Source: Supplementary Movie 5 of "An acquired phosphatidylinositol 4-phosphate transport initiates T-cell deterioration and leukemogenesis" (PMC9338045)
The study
The authors made mice whose T-cells carry a knock-in of human ORP4L, a protein of the oxysterol-binding protein family that they report in adult T-cell leukemia cells but not in normal T-cells. They isolate these T-cells and use fluorescent probes to follow lipids and the related protein OSBP at the plasma membrane and the Golgi.

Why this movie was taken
It follows cholesterol in living ORP4L knock-in mouse T-cells, alongside separate movies of PI(4)P and OSBP. Cells were transfected with mCherry-D4H, a cholesterol probe (red), about 18 h before confocal imaging at 37 °C. The methods describe an image every 20 s, with a 100 s baseline before the stimulus, anti-CD3 antibody (10 µg/mL). The movie is a single field with no labels, clock or scale bar; the moment of stimulation is not marked, and the real time per movie frame is not stated.

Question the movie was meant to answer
How is the cholesterol probe distributed between the plasma membrane and the Golgi over time in these cells, and does this change after stimulation?

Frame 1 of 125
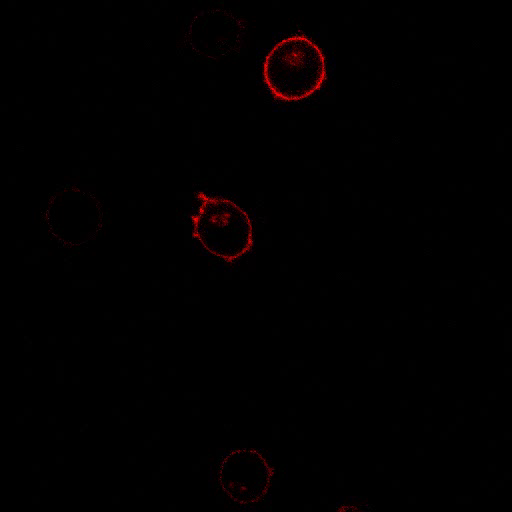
These T-cells hold most of their probe-accessible cholesterol at the plasma membrane, with a smaller pool in a compact internal compartment. mCherry-D4H derives from a bacterial toxin domain and binds accessible cholesterol; expressed in the cytosol, it should report mainly the cytosol-facing leaflet. Its localisation is only semi-quantitative, because in other cells strong expression of related D4 probes by itself drives them to the plasma membrane [PMC8178126]. In cells generally, cholesterol made in the ER reaches the plasma membrane through vesicles and lipid-transfer proteins. OSBP, for example, moves it from ER to trans-Golgi in exchange for PI(4)P [PMC10664280]. The experiment asks whether T-cells carrying ORP4L, a relative of OSBP, shift cholesterol between Golgi and surface when anti-CD3 engages the T-cell receptor.

If the movie begins with the described baseline, the cells are still unstimulated. The two strongest expressers show a continuous surface rim and a diffuse or lobed cluster off to one side, probably Golgi beside the large nucleus, though without a Golgi marker recycling endosomes are equally possible. The rest of the interior is dark, so little probe is free in the cytosol. The central cell bears small probe-rich protrusions on the side nearest its cluster, which suggests polarity. A dimmer cell has both pools too, while the faintest show little beyond a rim; differences in transfection probably explain much of this, so each cell is best compared with itself.

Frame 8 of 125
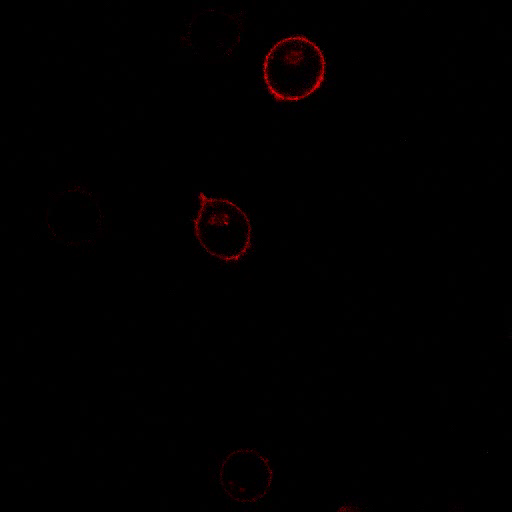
The T-cells keep their cholesterol distribution: plasma membrane rim and internal cluster both persist, and neither gains on the other. Both pools dim together by frame 8, by roughly 15% in the brightest cell, 17% in the central cell and a quarter in the dim lower cell. Because the cluster-to-rim ratio stays nearly the same within each cell, this is what bleaching or a small focus shift would do, and it gives no evidence for cholesterol moving inward or outward.

The clearer change is in surface shape. The central cell progressively smooths the flank nearest its cluster, losing most of its small protrusions but keeping the one at the tip. T-cell protrusions are supported by cortical actin, so these were probably retracted, or swung out of the optical section. Because folded membrane packs more probe into the same spot, flattening alone would also lower the signal there. If each frame is 20 s, the 100 s baseline would end around frame 6, but the smoothing began earlier, so it need not be a response to anti-CD3.

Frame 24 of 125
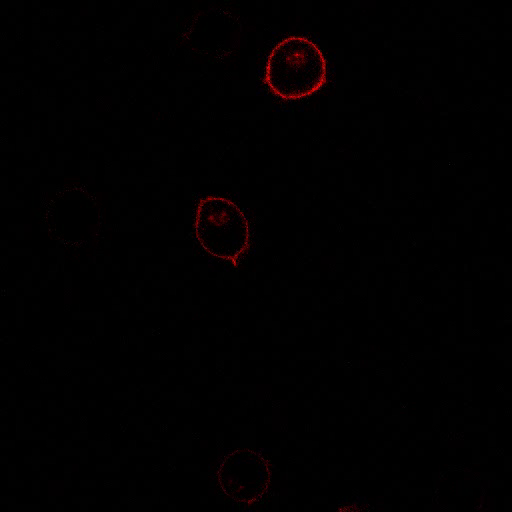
The central T-cell remodels its surface while its cholesterol stays divided between plasma membrane and internal cluster. It grows a narrow protrusion at the pole opposite the cluster, a small point by frame 11 and a distinct spike by about 16, while the older tip shrinks gradually to a blunt corner. The cluster does not follow, so the earlier hint of polarity, based on protrusions beside it, now looks weak. Local actin assembly at one site and disassembly at the other probably drive this. The spike's brightness probably reflects membranes packed close together rather than cholesterol enrichment.

The early fading stops: by about frames 12 to 16 the rims of the brightest, central and dim lower cells level off. Bleaching at a steady rate should have continued, so the surface pool is now close to stable. In the brightest cell, the cluster gains a brighter spot from about frame 19 while the rim stays strong. Compartment rearrangement or cholesterol arrival could explain it, as could movement through the focal plane. The central cell's cluster dims by nearly a fifth instead. At 20 s per frame, anti-CD3 would already be present, yet no shared shift between surface and interior appears.

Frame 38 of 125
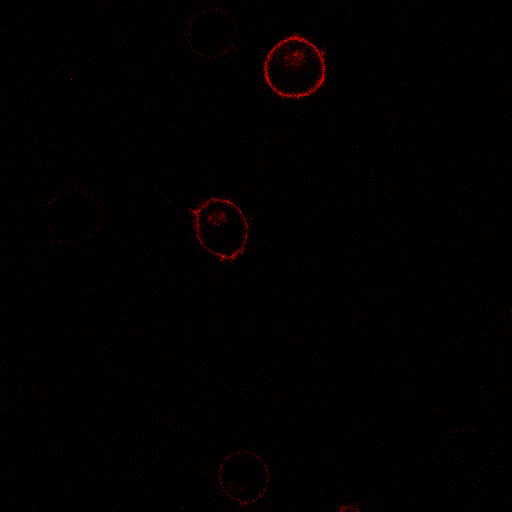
The T-cells are still turning over their surface protrusions while cholesterol stays split between plasma membrane and internal cluster. In the central cell, the spike opposite the cluster shortens gradually to low bumps, and the cell rounds up. Meanwhile a new spike grows on the cluster-side flank, near where the old tip had flattened, distinct by frame 31 and shorter again by 38. Protrusions coming and going at both ends suggest local cycles of cortical actin assembly and disassembly, not a stable front, though spikes tilting through the optical section could contribute. The cluster keeps its place throughout.

The brightest cell's internal bright spot spreads back into a diffuse patch by about frame 31 while its rim stays strong, so the earlier spot was probably a rearrangement or focal shift, not lasting cholesterol delivery. The dimmer cell's internal spots also blur and fade, without an obvious rim gain. At 20 s per frame, several minutes into anti-CD3, there is still no shared cholesterol shift.

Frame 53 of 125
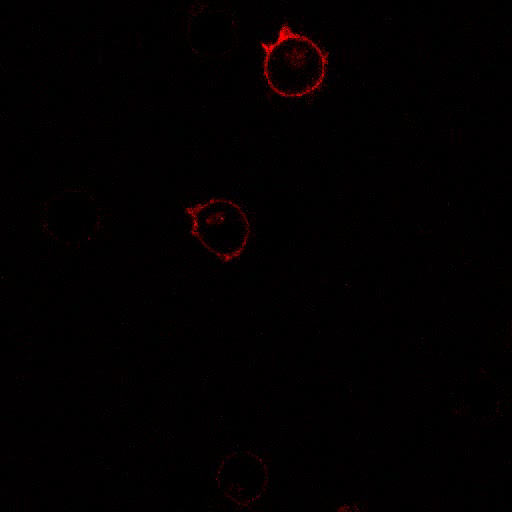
The brightest T-cell, nearly smooth until now, starts remodelling its surface on the side where its internal cluster lies. Small points appear by frame 41 and one lengthens into a spike by 42 to 43. By 45 it has thickened into a broad-based projection that persists, flanked by shorter spikes. Local actin assembly probably pushes out a ruffle or lamella-like fold. Its strong mCherry-D4H signal probably reflects stacked membrane, which raises the cell's total surface signal in the section by roughly a fifth. The cluster becomes more diffuse and its peak signal falls by about a fifth, but that loss is far smaller than the surface gain and the smooth part of the rim does not brighten, so membrane folding into the section explains it better than export of internal cholesterol.

In the central cell, the cluster-side spike regrows and broadens into a ragged, multi-pointed edge with the flank drawn inward beside it, while low bumps at the opposite pole gather into a blunt point. With both bright cells now most active beside their clusters, polarity deserves more weight than I gave it, though two cells could coincide. The central cell's cluster also condenses around one bright punctum at about frames 43 to 50, probably an endosomal or Golgi rearrangement. Neither cell clearly moves cholesterol between pools, and without a marked stimulus the protrusions cannot be assigned to anti-CD3.

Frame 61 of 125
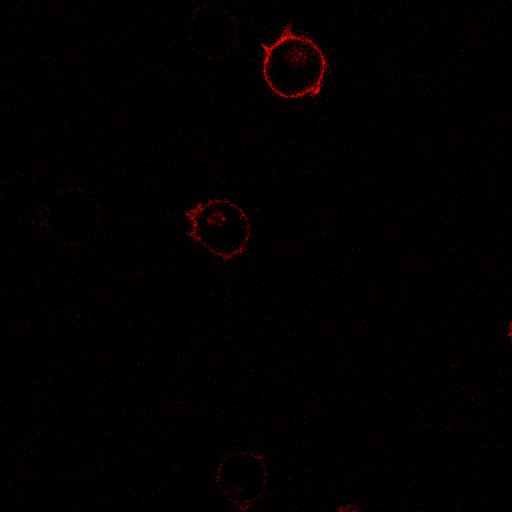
The brightest T-cell now remodels membrane on both sides, which weakens the polarity I favoured last time. A thickening appears around frames 57 to 58 on the flank roughly opposite its internal cluster and becomes a distinct probe-rich bump by 60 to 61, while the broad cluster-side projection narrows to a thinner spike. Local actin assembly probably folds the new bump outward as the older projection partly retracts. Its mCherry-D4H signal probably reflects piled-up membrane, since the neighbouring rim and the cluster hold steady.

The central cell keeps its ragged cluster-side edge, but the blunt point at its opposite pole sinks and the cell rounds slightly. Its bright puncta merge into a lobed patch, so the earlier condensation was a passing rearrangement or focal shift. The dim lower cell shows a small protrusion near its faint internal spots. Cholesterol stays divided between surface and interior, with no shared shift toward either.

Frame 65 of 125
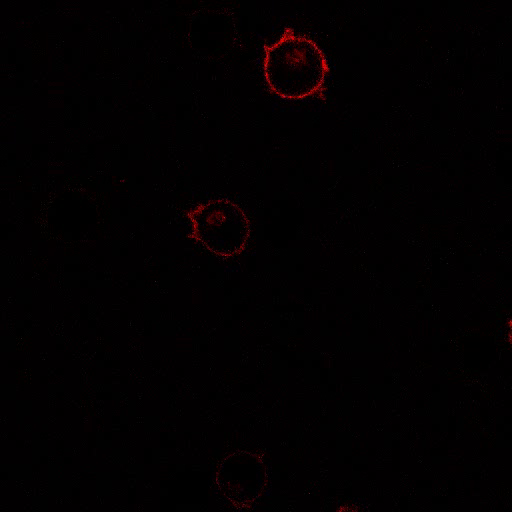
The brightest T-cell keeps reshaping its surface without moving cholesterol between pools. Its compact bump opposite the internal cluster reaches farther out through frames 62 to 63, and by 64 to 65 has become a thin, frayed, dimmer protrusion. This supports the earlier reading that the bump was bright because of piled-up membrane: as the fold probably opens or thins, less probe sits in each spot, although part of it may have left the optical section. A second thickening builds farther along the same flank from about frame 63 and is strong by 65, while the cluster-side spikes become shorter and blunter. Local actin assembly is probably starting at new sites as older ones wane.

The central cell holds two points on its cluster-side edge with the membrane drawn in between them, and its opposite pole rounds off by frame 64. That edge has now outlasted its other protrusions, so this cell may have a steadier polarity than the brightest one. Its rim has meanwhile lost about a fifth of its signal since frame 53, while the lobed cluster stays in place and keeps its brightness, so the interior gains relative to the surface. Bleaching should dim both pools, so this may be a first loss of surface cholesterol, but it is confined to this cell.

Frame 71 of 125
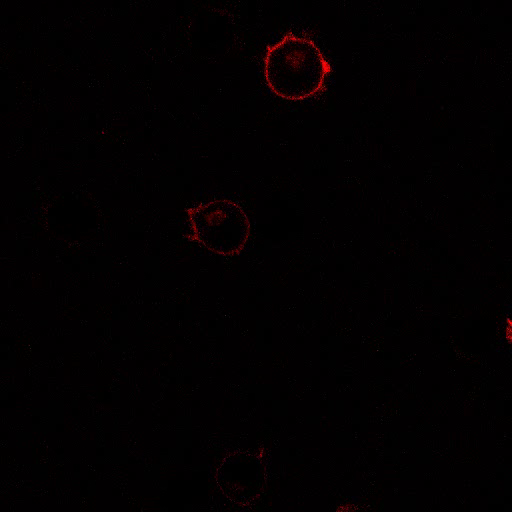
The brightest T-cell is concentrating its surface remodelling at one site, the flank thickening first seen at frame 63. This grows steadily into a compact, solid-looking knob, most prominent at frames 70 to 71, while the frayed protrusion farther along the same flank shrinks to a faint haze and the cluster-side projection sinks lower. The earlier bump began in the same compact, bright form, so local actin assembly is probably folding membrane here again. A small vesicle-filled swelling or true cholesterol enrichment would look similar, and a second membrane marker would be needed to tell. The internal cluster dims by about a fifth as the knob grows, but it has fluctuated by this much before and the rest of the rim does not brighten, so the knob is not good evidence for cholesterol leaving the interior.

The central cell keeps its two cluster-side points, with the membrane between them now straighter, perhaps under tension. This supports its steadier polarity. Its cluster stays slightly brighter relative to its rim than before, with no further gain. In the dim lower cell, the small protrusion away from its internal spots becomes more distinct by frames 70 to 71. No cholesterol shift is shared between cells.

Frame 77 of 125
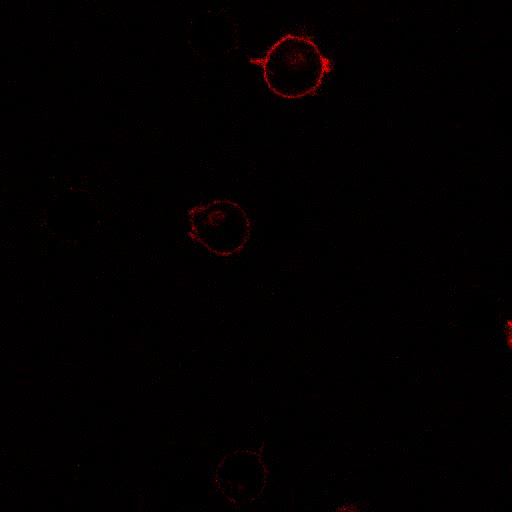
The brightest T-cell opens a new site of surface growth: a thin spike, faint at frame 74 and distinct by 75, lengthens and strengthens through 77 on a flank about a quarter-turn from its knob, near where a low point had stood. Growth over so few frames fits fast local actin assembly pushing out a filopodium-like process, though a fold tilting into the section is possible. The knob stays bright but loosens into a ragged outline at 76 to 77, as the earlier bump did before fraying. That favours folded membrane over lasting cholesterol enrichment. The cluster-side projection keeps sinking.

The central cell's cluster-side points shorten and blunt, so that edge is less stable than I suggested. Its internal cluster tightens into a ring-like shape with a dim centre, perhaps Golgi around the centrosome or a large endosome; earlier frames only hint at this. The dim lower cell's protrusion thins into a longer spike. Rims hold, and no cholesterol shift is shared between cells.

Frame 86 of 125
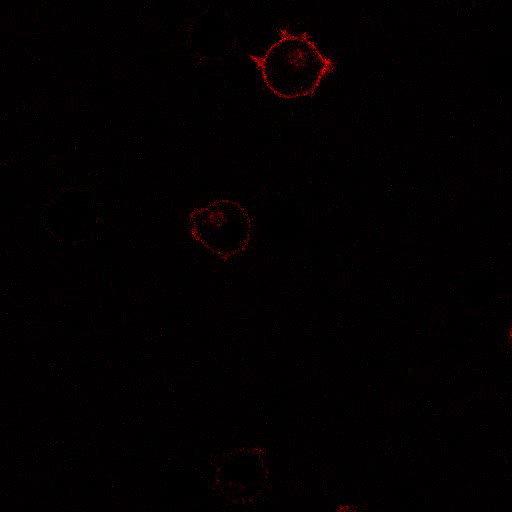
The brightest T-cell now keeps several protrusions going at once around its surface, so its actin activity looks distributed rather than polarised. The spike that appeared at frame 75 persists but broadens at its base, and the knob spreads into a wedge that merges with the rim. Its cluster-side membrane, which had been sinking, pushes out again around frames 83 to 85 into two distinct points by 86. The rim runs straighter beside the wedge, perhaps because actin pushing outward there puts the neighbouring membrane under tension.

The central cell starts a small spike on a flank away from its cluster, faint at frames 80 to 81 and clear by 83 to 85, while its cluster-side points flatten into a thickened edge. Its cluster flickers between ring-like and filled from frame to frame, but over the whole interval a brighter border surrounds a slightly dimmer centre, so the ring shape is weak yet probably real. The dim lower cell's spike shortens to a stub. In the brightest cell the rim slips by about 6% while the cluster, lowest around frames 77 to 83, recovers by about 15%. That is within earlier fluctuations, so cholesterol transfer between pools is not yet shown.

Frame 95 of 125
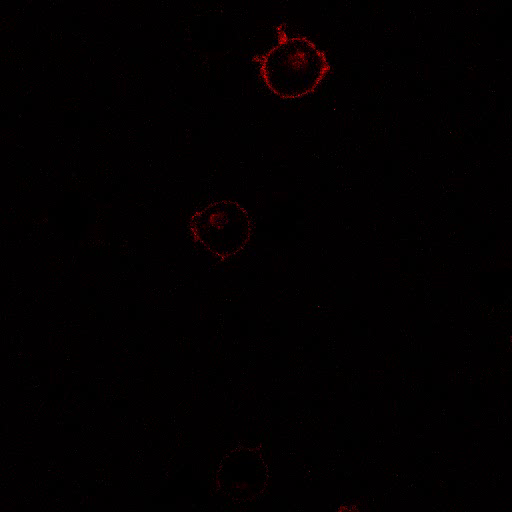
Accessible cholesterol now shifts toward the interior, relative to the surface, in several T-cells at once. In the brightest cell the rim loses about 14% between frames 86 and 95 while the cluster gains about 16%. In the central cell the rim falls by about a fifth while the cluster holds, and in the dim lower cell the rim falls by about a quarter while its internal spots nearly keep their level. Bleaching should dim both pools and cannot brighten a cluster, so this is the first shared sign of redistribution. Endocytosis, or lipid-transfer proteins acting on Golgi or endosomes, could carry it. Internal movement or a small focus change could add to it, so it still has to persist.

The brightest cell meanwhile concentrates outward growth into one protrusion while its other sites wind down. Of the two cluster-side points, one lengthens from about frame 88 into a thick-based process with a thin, bent tip, while its neighbour flattens into the rim. The wedge draws back to a blunt corner and the older spike shortens and frays. Local actin assembly probably drives the growth. The central cell keeps the small spike away from its cluster, now at the point of a slightly tapered flank.

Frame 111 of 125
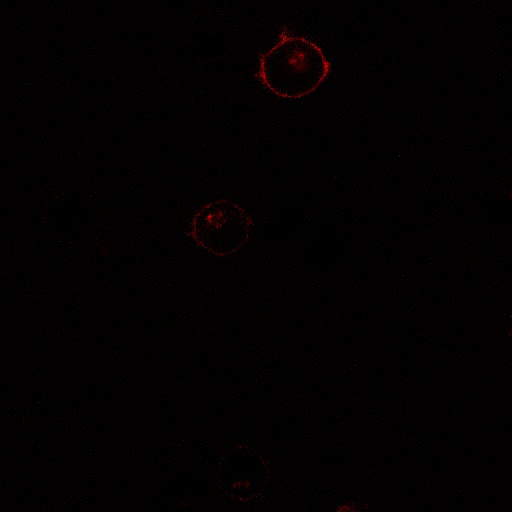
The T-cells continue to shift accessible cholesterol toward the interior, and the three cells with a clear internal pool now agree. In the brightest cell the rim loses another fifth between frames 95 and 111 while the cluster gains about a tenth, resolving into a few bright puncta; around frame 102 the brightest part of the cluster overtakes the typical rim. The central cell's rim also falls by a fifth while its cluster brightens and gains a strong spot at its outer edge from about frame 100. In the dim lower cell the internal spots brighten by more than half against a fading rim. Uniform bleaching would lower both pools together, so the sign seen at frame 95 deserves more weight. A shared focus drift could also sharpen internal spots, but the cells keep nearly the same outline size, which limits it. Endocytosis or lipid-transfer proteins could carry cholesterol inward; the route, and any role for ORP4L or anti-CD3, remains unproven.

Surface activity meanwhile declines in the brightest cell: its long cluster-side process shortens to a frayed stub, the older spike sinks into the rim, and the wedge sharpens until about 103, then blunts. Actin-supported protrusions are probably retracting. The central cell's cluster-side edge narrows to a spike around 103 to 108, and its other small spike is gone by 111.

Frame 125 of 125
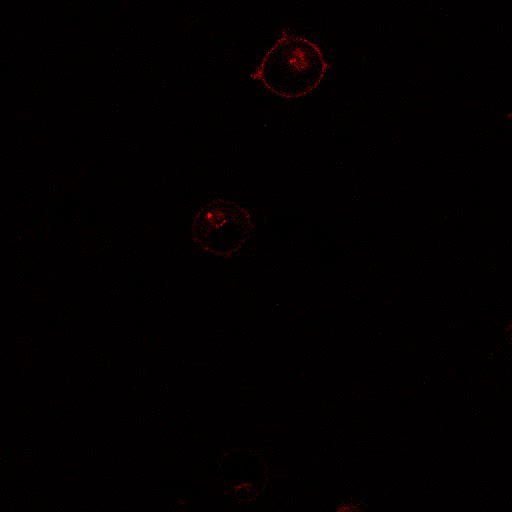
The T-cells end the movie with much more of their accessible cholesterol signal in the internal cluster, relative to the surface, than they began with. The brightest cell's rim falls by another fifth between frames 111 and 125 while its cluster brightens by about 30%, the steepest internal gain it has shown. In the central and dim lower cells the rims, already faint and patchy, barely fall further, yet the internal pools keep rising by about a quarter and a half. The gain inside is therefore not just a stable cluster left behind by a fading surface. In the central cell the outer spot stays bright, a short streak appears on the inner edge, and a faint haze spreads between cluster and rim; this could be small vesicles or probe released into the cytosol, or membrane seen at a slant, since its rim also blurs slightly. Net movement inward by endocytosis or lipid-transfer proteins is plausible, but the cluster is not proven to be Golgi. The gradual, late change does not identify an anti-CD3 response or ORP4L's role.

Surface remodelling continues: the brightest cell gathers one ragged flank into a pointed projection by frame 116, persisting to the end, while the bump opposite shrinks. The central cell's cluster-side spike retracts by about 118, probably as actin support is lost.

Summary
In these ORP4L knock-in T-cells, accessible cholesterol, reported by mCherry-D4H, sits at first mainly at the plasma membrane, with a smaller pool in a compact compartment beside the probable nucleus. Vesicle traffic and lipid-transfer proteins are known to maintain such pools in other cells. Both pools dimmed together until about frame 12, then the rims nearly levelled off. The central cell's rim began falling again somewhere around frames 40 to 60, and those of the brightest and dim lower cells at about 78 to 84. Internal signal then rose, from about frame 79 in the brightest cell, 85 in the central cell and 94 in the lower one (roughly 26 to 31 min, if frames are 20 s apart). By frame 125, cluster-to-rim ratios had risen about threefold in the two bright cells and more in the lower one. The cells meanwhile kept remodelling their surface: the central cell grew and lost spikes from the start, and the nearly smooth brightest cell became active from about frame 41. Local actin assembly probably drove this, without one lasting front.

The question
The probe moves, in relative terms, from the plasma membrane toward the internal compartment, and the change is late and shared by all three cells with a clear internal pool. Bleaching probably contributes to the early joint dimming, but cannot explain rims that level off and then fall faster, or clusters that brighten. Outline size changes by only a few percent, which argues against a large focus shift, though a small drift could still sharpen internal structures. In the brightest cell the internal gain in this section is well below the rim loss, so bleaching or movement elsewhere must account for part of that loss. A perinuclear cytosolic D4H signal can be Golgi: in HeLa cells lacking ORP9 and GRAMD1 proteins it gathers around a Golgi marker [PMC10514280]. Without such a marker here, recycling endosomes remain possible. With no marked stimulus and no unstimulated or ORP4L-free cells, the shift cannot be assigned to anti-CD3 or ORP4L. If anti-CD3 came after the 100 s baseline, the cluster rise followed it by more than 20 min.

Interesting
First, the brightest cell reuses protrusion sites: the flank that formed a knob at frame 71 was a wedge at 86 and still bears a bump at 125, and the cluster-side site active at 42 to 72 grows again from about 80. Stable cortical or substrate attachment sites could explain this. I am fairly sure of the recurrence; 3D imaging with an actin reporter and Arp2/3 or formin inhibitors would test the cause.

Second, the paper's companion movies show related changes in other ORP4L cells. OSBP leaves internal spots for the plasma membrane, peaks there near frame 100 of 150 and is back inside by 130 to 150, while surface PI(4)P falls to a minimum around frames 60 to 75 of 127 and partly recovers. OSBP exchanges cholesterol for PI(4)P at the trans-Golgi in other cells [PMC10664280], so it could help move the cholesterol seen here. The movies share no clock or cells, so confidence is low; imaging OSBP and D4H together, with OSBP inhibited, would test it.

Third, the interior signal resolves late into distinct structures: a spot and streak in the central cell, a bar- or arc-like group in the lower one (frame 125). Endosomes, tubules or rearranged Golgi would fit; cholesterol can also pass from Rab11 recycling endosomes to the trans-Golgi with OSBP [PMC5940305]. The structures recur over many frames, although compression may straighten their edges; their identity is open, and Golgi and Rab11 markers would settle it.

